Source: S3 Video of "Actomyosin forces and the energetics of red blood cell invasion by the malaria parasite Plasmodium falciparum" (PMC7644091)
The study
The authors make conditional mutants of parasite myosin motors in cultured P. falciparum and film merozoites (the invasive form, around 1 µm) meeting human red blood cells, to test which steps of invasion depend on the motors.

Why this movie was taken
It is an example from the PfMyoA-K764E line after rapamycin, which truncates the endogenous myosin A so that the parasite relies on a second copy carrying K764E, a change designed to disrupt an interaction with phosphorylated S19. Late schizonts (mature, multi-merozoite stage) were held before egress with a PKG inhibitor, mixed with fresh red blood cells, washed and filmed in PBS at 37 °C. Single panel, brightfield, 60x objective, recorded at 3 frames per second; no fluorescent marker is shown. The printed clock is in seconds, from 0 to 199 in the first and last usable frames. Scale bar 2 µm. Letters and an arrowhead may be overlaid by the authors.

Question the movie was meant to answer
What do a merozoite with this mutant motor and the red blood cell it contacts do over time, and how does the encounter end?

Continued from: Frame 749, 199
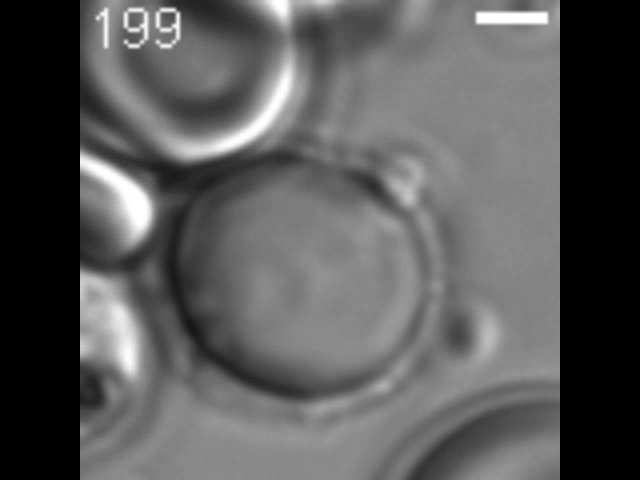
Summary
A merozoite enters a red cell by adhering, deforming the membrane, forming a junction and pulling itself through with myosin A on actin, against host tension and the spectrin cortex. Here a merozoite carrying K764E myosin A, which in vitro is slower but gives more ensemble force than wild type (PMC6650474), attached by clock 5 and made two brief, mild dents at about 7 and 12. The authors' "I" spans 25 to 41; the exposed body slid inward slowly and was lost from the rim by about 52. A dark-centred body, probably the parasite in its vacuole, became distinct at 57 to 58 and was still there in the nineties.

The host then transformed. It narrowed gradually from about 8 µm before entry to 7.1 µm by 97; corners formed by 82, and its margin broke into projections between 96 and 100, well after the authors' "E" at 74. From 151 to 161 a granular body emerged at the old entry site, and at 174 the host edge there sprang outward. The body was still there, rocking, at 199, with the host rounded and not recovered to a disc, probably because the parasite was expelled but stayed attached.

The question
The movie answers this partly. The mutant merozoite attached, weakly deformed its host and very probably entered (clocks 57 to 74), so K764E did not prevent entry in this encounter. Scored internalisation took 16 to 17 seconds, against a 10 to 11 second average for unmodified parasites (PMC4344246). The host responded with echinocytosis (100 and 136). The encounter most likely ended in failure: a merozoite-sized body reappeared where the parasite had entered (157, 161, 188 and 199) and stayed on the surface.

Expulsion is inferred. The parasite was not followed continuously after about 100, and a persistent vesicle or spicule cluster could look similar. One unlabelled cell, without a control, cannot show that the mutation caused the slow entry or this outcome, or whether the pore failed to seal.

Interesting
1. The presumed expulsion began about 50 seconds after echinocytosis became clear, so host contraction may push out a parasite whose entry pore is unsealed. Parasites lacking SUB2, with a sealing defect, are also sometimes ejected, there with host lysis (PMC7723409); no lysis is seen here. Confidence is low to moderate. Label the parasite and host membrane, add an extracellular dye to test sealing, and compare hosts with echinocytosis suppressed or tension altered.

2. The host narrowed slowly for about a minute from late in entry, then broke into projections around most of its margin within about four seconds, losing only a further 0.2 to 0.3 µm. This suggests gradual change crossing a threshold in membrane-cortex balance. I am confident of the two time courses, but not their cause. Calcium imaging with volume measurement, in low-calcium medium or with potassium-channel block, would test it.

3. At clock 174 the host edge at the exit site sprang outward by about 0.3 µm within half a second, and the body on it then switched repeatedly between round and elongated outlines. A link holding the edge in may have been released, leaving the parasite on a looser tether. Confidence is low, since a small roll of the cell could look similar. Faster three-dimensional imaging with both membranes labelled would separate these. The host's failure to recover by 199 is not informative, as echinocytosis usually lasts 5 to 10 minutes (PMC4344246).

